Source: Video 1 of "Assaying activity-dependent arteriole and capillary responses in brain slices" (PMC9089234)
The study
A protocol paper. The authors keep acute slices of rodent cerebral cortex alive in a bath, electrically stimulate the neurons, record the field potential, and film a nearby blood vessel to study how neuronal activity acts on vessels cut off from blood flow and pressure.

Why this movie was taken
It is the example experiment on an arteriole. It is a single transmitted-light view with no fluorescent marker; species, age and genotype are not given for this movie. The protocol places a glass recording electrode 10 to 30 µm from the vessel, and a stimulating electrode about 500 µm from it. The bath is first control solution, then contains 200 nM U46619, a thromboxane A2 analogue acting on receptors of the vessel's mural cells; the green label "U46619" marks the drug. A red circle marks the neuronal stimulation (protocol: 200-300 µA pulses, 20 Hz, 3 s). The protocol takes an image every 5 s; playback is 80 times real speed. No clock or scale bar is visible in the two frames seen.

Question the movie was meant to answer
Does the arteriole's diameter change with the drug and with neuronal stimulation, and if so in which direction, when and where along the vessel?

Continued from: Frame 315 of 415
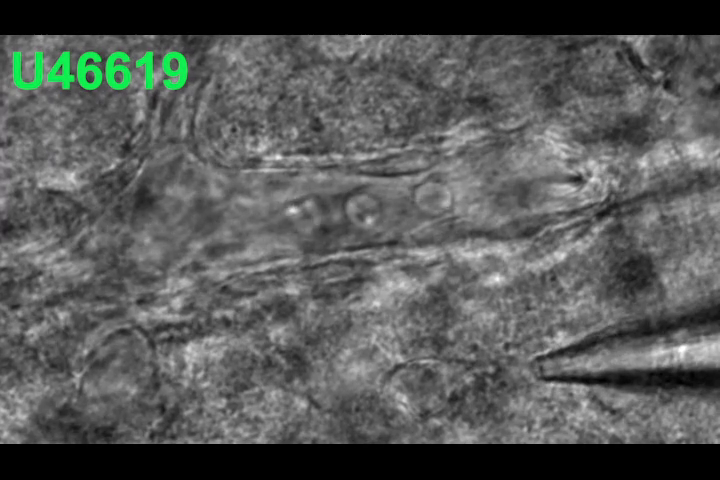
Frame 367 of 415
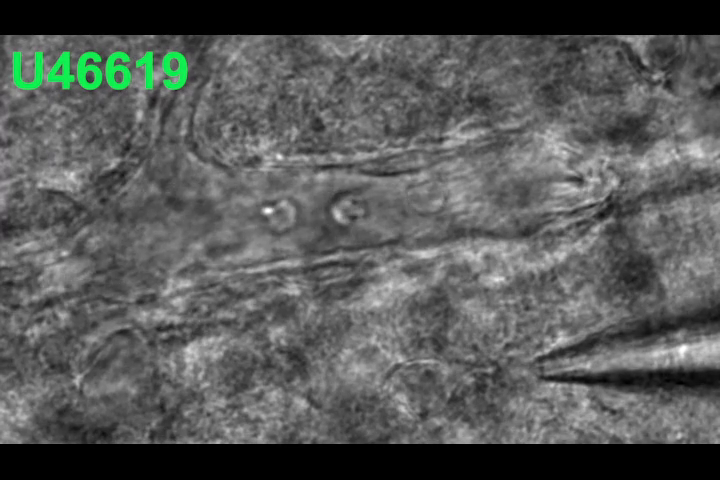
The arteriole keeps dilating, then starts to lose the dilation. The lumen widens until about two and a half minutes after stimulation, counting 5 s per new image, when it is about 6% wider than just before the stimulus and only 4% short of its drug-free width. Most of the lost calibre returns through outward movement of the lower wall, with a little from the upper. By the end of the interval it has narrowed again by about 1-2%; the branch mouth stays open. A dilation that far outlasts the stimulus fits slow signals such as prostaglandins or astrocyte products, with U46619 still bound and pulling the muscle back as they fade.

The red cells no longer race backward. They first hover, tilting in place, then the two leading cells creep away from the pipette end again, by about half a diameter, the foremost farthest. The rearmost hardly advances and fades, probably leaving focus. Outward drift resuming as the wall turns inward fits returning tone, although leakage explains it as well. Wall lines near the pipette fade as neuropil detail changes too, which favours refocusing.

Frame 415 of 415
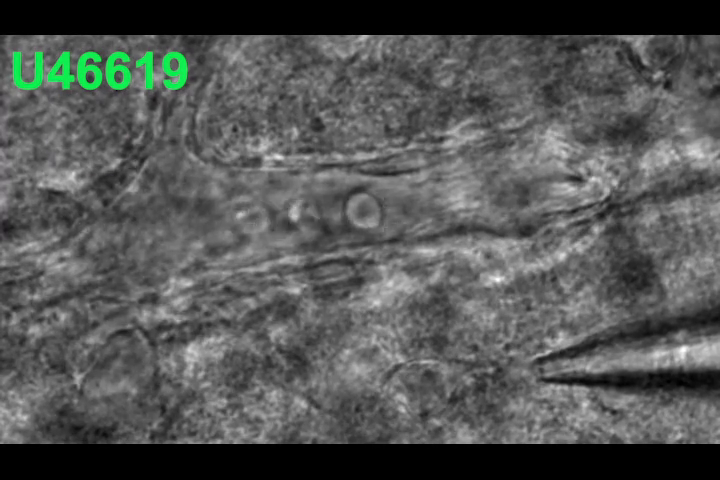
The arteriole is slowly regaining tone in U46619 after its dilation. Over about two and a half minutes, counting 5 s per new image, the lower wall creeps back toward the lumen, taking about 2% off the width, while the upper wall holds and the branch mouth stays open. At the end the lumen is about 7% narrower than before the drug, yet still slightly wider than just before stimulation, so the dilation has faded by roughly half. Decay of the dilator signal with thromboxane receptors still active would do this. The oval body in the lower wall becomes plumper and sharper again as the wall moves in; its shape has followed the calibre in both directions, which supports a mural cell shortening, though focus also affects it.

The three red cells drift away from the pipette end again, unevenly. The rearmost returns to focus as a smooth round cell, confirming that it had not lysed, and advances nearly two diameters. The middle cell pauses, then closes on the foremost, which moves only late. Leakage explains this staggering, with gentle squeezing perhaps adding to it.

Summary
An arteriole's calibre reflects how strongly its mural cells contract. Without blood pressure this vessel started wide and held its width to within a fraction of a percent for about three and a half minutes. Times assume one new image per 5 s; only three of every five frames are new, so a frame lasts about 3 s. U46619, marked from frame 71, should raise smooth-muscle calcium and calcium sensitivity. The vessel hardly changed for two and a half minutes (frame 121), then narrowed steadily. By frame 195, about six minutes into the drug, the lumen along the middle stretch was about 8% narrower, and by frame 290 about 10%. The lower wall did nearly all the moving.

Stimulation came at about fourteen and a half minutes (frame 291). After about 10 s the vessel constricted abruptly, peaking near frame 299 at 15% below its drug-free width, while red cells surged outward together. It then relaxed as fast, drawing the cells back, and passed its pre-stimulus width about 40 s after the mark. It kept dilating until about two and a half minutes (near frame 341), reaching roughly 96% of the drug-free width, then slowly regained about half the lost tone by the end.

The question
Yes, the diameter changes with both. U46619 slowly constricts the arteriole, by 4-7% near the branch and 11-13% nearer the pipette (frames 195-290), while the branch mouth and distant neuropil stay put. Stimulation evokes a biphasic response: a further constriction of 5-6% lasting under a minute, then a dilation to about 6% wider than just before the stimulus. Refocusing steps account for only a small part of the slow narrowing. The companion movie of a capillary likewise narrows in the drug and re-widens after stimulation. One arteriole and one stimulus, without a drug-only or stimulus-only control, cannot establish cause or mechanism.

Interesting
1. A fast constriction precedes the slow dilation (frames 294-341). Two signals with different speeds may act on the same muscle, for example potassium first and prostaglandins later. I am confident of the movement, less of its cause, because tissue swelling could also press the wall inward. Test with smooth-muscle calcium imaging during stimulation, tetrodotoxin to silence neurons, and blockers of prostaglandin synthesis and potassium channels.

2. One wall does most of the moving, and an oval body within it plumps as the vessel narrows and flattens as it widens (290-298, 315-340, 390-415). Mural cells may contract unequally around the vessel, or surrounding tissue may hold the upper wall. Confidence is moderate, because focus affects the oval. Test with three-dimensional imaging of labelled smooth muscle and its calcium.

3. Red cells report the fast response: they move outward together, then reverse (frames 295-308), on top of a leak present before the drug. In a slice without flow, the arteriole may act as a small pump. Confidence is moderate. Test with particle tracking and simultaneous diameter measurement along the whole vessel, including its cut ends.

